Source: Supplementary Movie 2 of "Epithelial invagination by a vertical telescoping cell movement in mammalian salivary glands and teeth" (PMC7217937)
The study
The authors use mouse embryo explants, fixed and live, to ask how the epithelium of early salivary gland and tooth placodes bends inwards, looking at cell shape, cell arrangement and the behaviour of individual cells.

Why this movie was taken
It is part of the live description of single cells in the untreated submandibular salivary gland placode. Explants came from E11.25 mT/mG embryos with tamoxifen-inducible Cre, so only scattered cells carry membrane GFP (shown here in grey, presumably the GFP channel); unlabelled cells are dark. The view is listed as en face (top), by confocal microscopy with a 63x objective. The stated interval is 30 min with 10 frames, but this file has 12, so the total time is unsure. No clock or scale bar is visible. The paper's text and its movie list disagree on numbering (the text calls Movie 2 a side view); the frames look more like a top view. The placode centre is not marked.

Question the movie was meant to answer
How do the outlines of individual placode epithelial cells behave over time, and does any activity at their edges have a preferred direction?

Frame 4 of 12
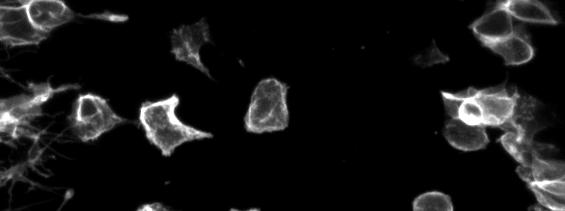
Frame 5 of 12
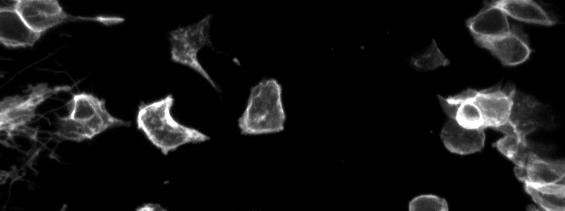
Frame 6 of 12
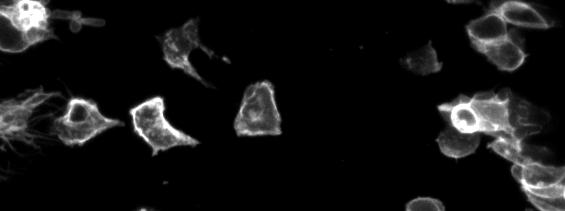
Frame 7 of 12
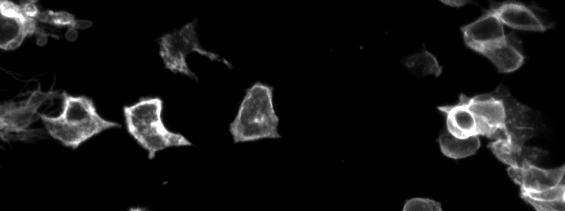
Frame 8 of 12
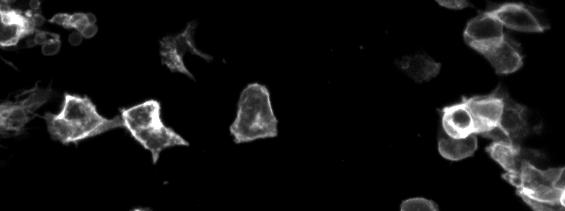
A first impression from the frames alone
The arm's tip site is occupied before the arm is visible and then hardly moves. Frames: a small speck lies apart from the faint cell on its mid-field side in frames 4 and 5, before a continuous arm is seen in frame 7. By eye, relative to the compact cell, the arm's end and the later isolated tip stay close to that same spot to frame 12 while the intervening shaft thickens, beads, fades and returns. Inference: the process may have reached a fixed attachment site early through a thin or out-of-plane shaft, so the apparent lengthening at frames 6 to 7 would be thickening of an existing tether. An anchored tether could sense or pull, unlike a free exploratory protrusion, and would change how protrusion length is scored.

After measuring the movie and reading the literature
Arm tip appears first, shaft fills in later
In a developing mouse salivary gland, the end of one thin cell arm was visible before the arm itself and then kept roughly the same distance from its own cell for nine frames, but it moved along with that cell, so nothing shows that it is anchored.

The tests that would prove a tether - depth, an adhesion marker, cutting the shaft, faster imaging - cannot be run here, and the one that can gave no support. What remains is a modest, real observation on 1 arm of 1 cell in 1 movie.

Rim cells of the early salivary placode reach inwards with apical processes. In one faint cell the far end of such an arm is seen before its shaft. In frame 4 a spot stands clear of the cell, brighter than in any of 152 empty control windows per frame, with nothing measurable between. In frame 5 a dotted shaft already lies on the joining line, and in frame 7 it is continuous. Later the shaft gaps and returns while the end persists. Distance from cell front to tip was 42 px at first sight and 40 at the end, with mean 41 and SD 4, about 10 µm. So the visible 'growth' in frames 6-7 is mostly the shaft becoming visible, though a slight positive trend leaves room for small lengthening. Before frame 4 the site is at noise, so it was not shown to be occupied.

Whether the tip 'hardly moves' depends on what it is compared with. Relative to the compact cell it wanders 4.0 px rms, less than the same cell's lower process (10.0), yet no less than the same cell's upper corner (4.2). Relative to three landmarks further right it slides steadily away by 8-12 px, 2-3 µm, and the cell's own front slides with it. A tip held by the wider tissue while its cell moves would look different. A grip on a nearby cell moving in step is not excluded.

The simplest account is an ordinary process with a thicker end, oblique to the plane. The cell's in-plane area rises and falls, the 5-to-6 step is the largest change in the movie, and the black level is clipped. This geometry is inferred; thickening cannot be told from refocusing. Knobbed processes are visible in Movies 1 and 3, probably of the same two cells, and loose specks occur there too.

The paper prints this gapped arm in Fig. 3d without comment. It measures placodal protrusion persistence at roughly 220 min, so an arm seen for nine frames, about four hours at the stated interval, is not unusual. The nearest earlier work, on tooth shoulder cells, already reports inward apical protrusions contacting neighbours and carrying punctate E-cadherin. What is left is a caution: in single planes, protrusion length can appear to jump when only the shaft's visibility changes.

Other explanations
1. Anchored tether to a central neighbour, ~12%. For: tip steadier than the same cell's lower process (4.0 vs 10.0 px rms) and than the concave cell's tip in frames 4-9 (4.4 vs 5.8); shaft fades and returns without loss of the end. Against: the same cell's upper corner is equally steady (4.2); tip and own front move together (x-position correlation 0.44-0.87 over five references); the tip drifts 2-3 µm away from tissue further right, as the cell front does. An anchor on the compact cell or another nearby cell moving with it is not excluded.
2. Speck is debris or another cell's fragment met later by the arm, ~10%. For: loose specks occur in the 3D rendering; true gap in frame 4. Against: dotted shaft on the line in frame 5 and same relative position afterwards.
3. Some other mix, including real slow lengthening or a different cell process, ~13%.
4. Noise or compression: <1% (0 of 152 control windows per frame).
Separate question of origin: growth within the one interval from frame 3 to 4, or entry into the plane. The site is empty in frames 1-3, but the section through the cell was also growing; cannot tell.

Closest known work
PMC4784948 (opened at passages): nearest. Tooth shoulder cells extend dynamic apical protrusions towards the midline that interact with protrusions of suprabasal cells and contain punctate E-cadherin. Same: inward apical process making cell-cell contact. Differs: tooth, no tip tracked over time, no shaft-visibility point. Left as new here: only the order of appearance and constant reach of 1 arm.
PMC7217937 (opened, source): same arm pictured; length, direction and persistence measured; order of appearance not reported.
PMC11192418 (opened at passages): mosaic live imaging of dental epithelium; the protrusions noted point to the basement membrane.
PMC5862898 (abstract only): cultured mammary carcinoma cells joined by thin E-cadherin-dependent tethers.
PMC2910478 and PMC6345628 (abstracts only): stationary filopodia and filopodial tip adhesions in cultured cells.

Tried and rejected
First tip tracks mixed arm and lower process in frames 7, 10 and 11; replaced with separate regions. The concave cell's tip track is invalid from frame 10, so only frames 4-9 are used. The front was measured at fixed rows, so only its x motion is informative. Movie 1's late speck near (505, 79) could not be matched to this arm: approximate alignment favours the compact cell and the two movies' scales did not reconcile (inference). Compression noise as source of the speck and occupation of the site in frames 1-3 were both rejected. An anchor fixed to the wider tissue was not supported.

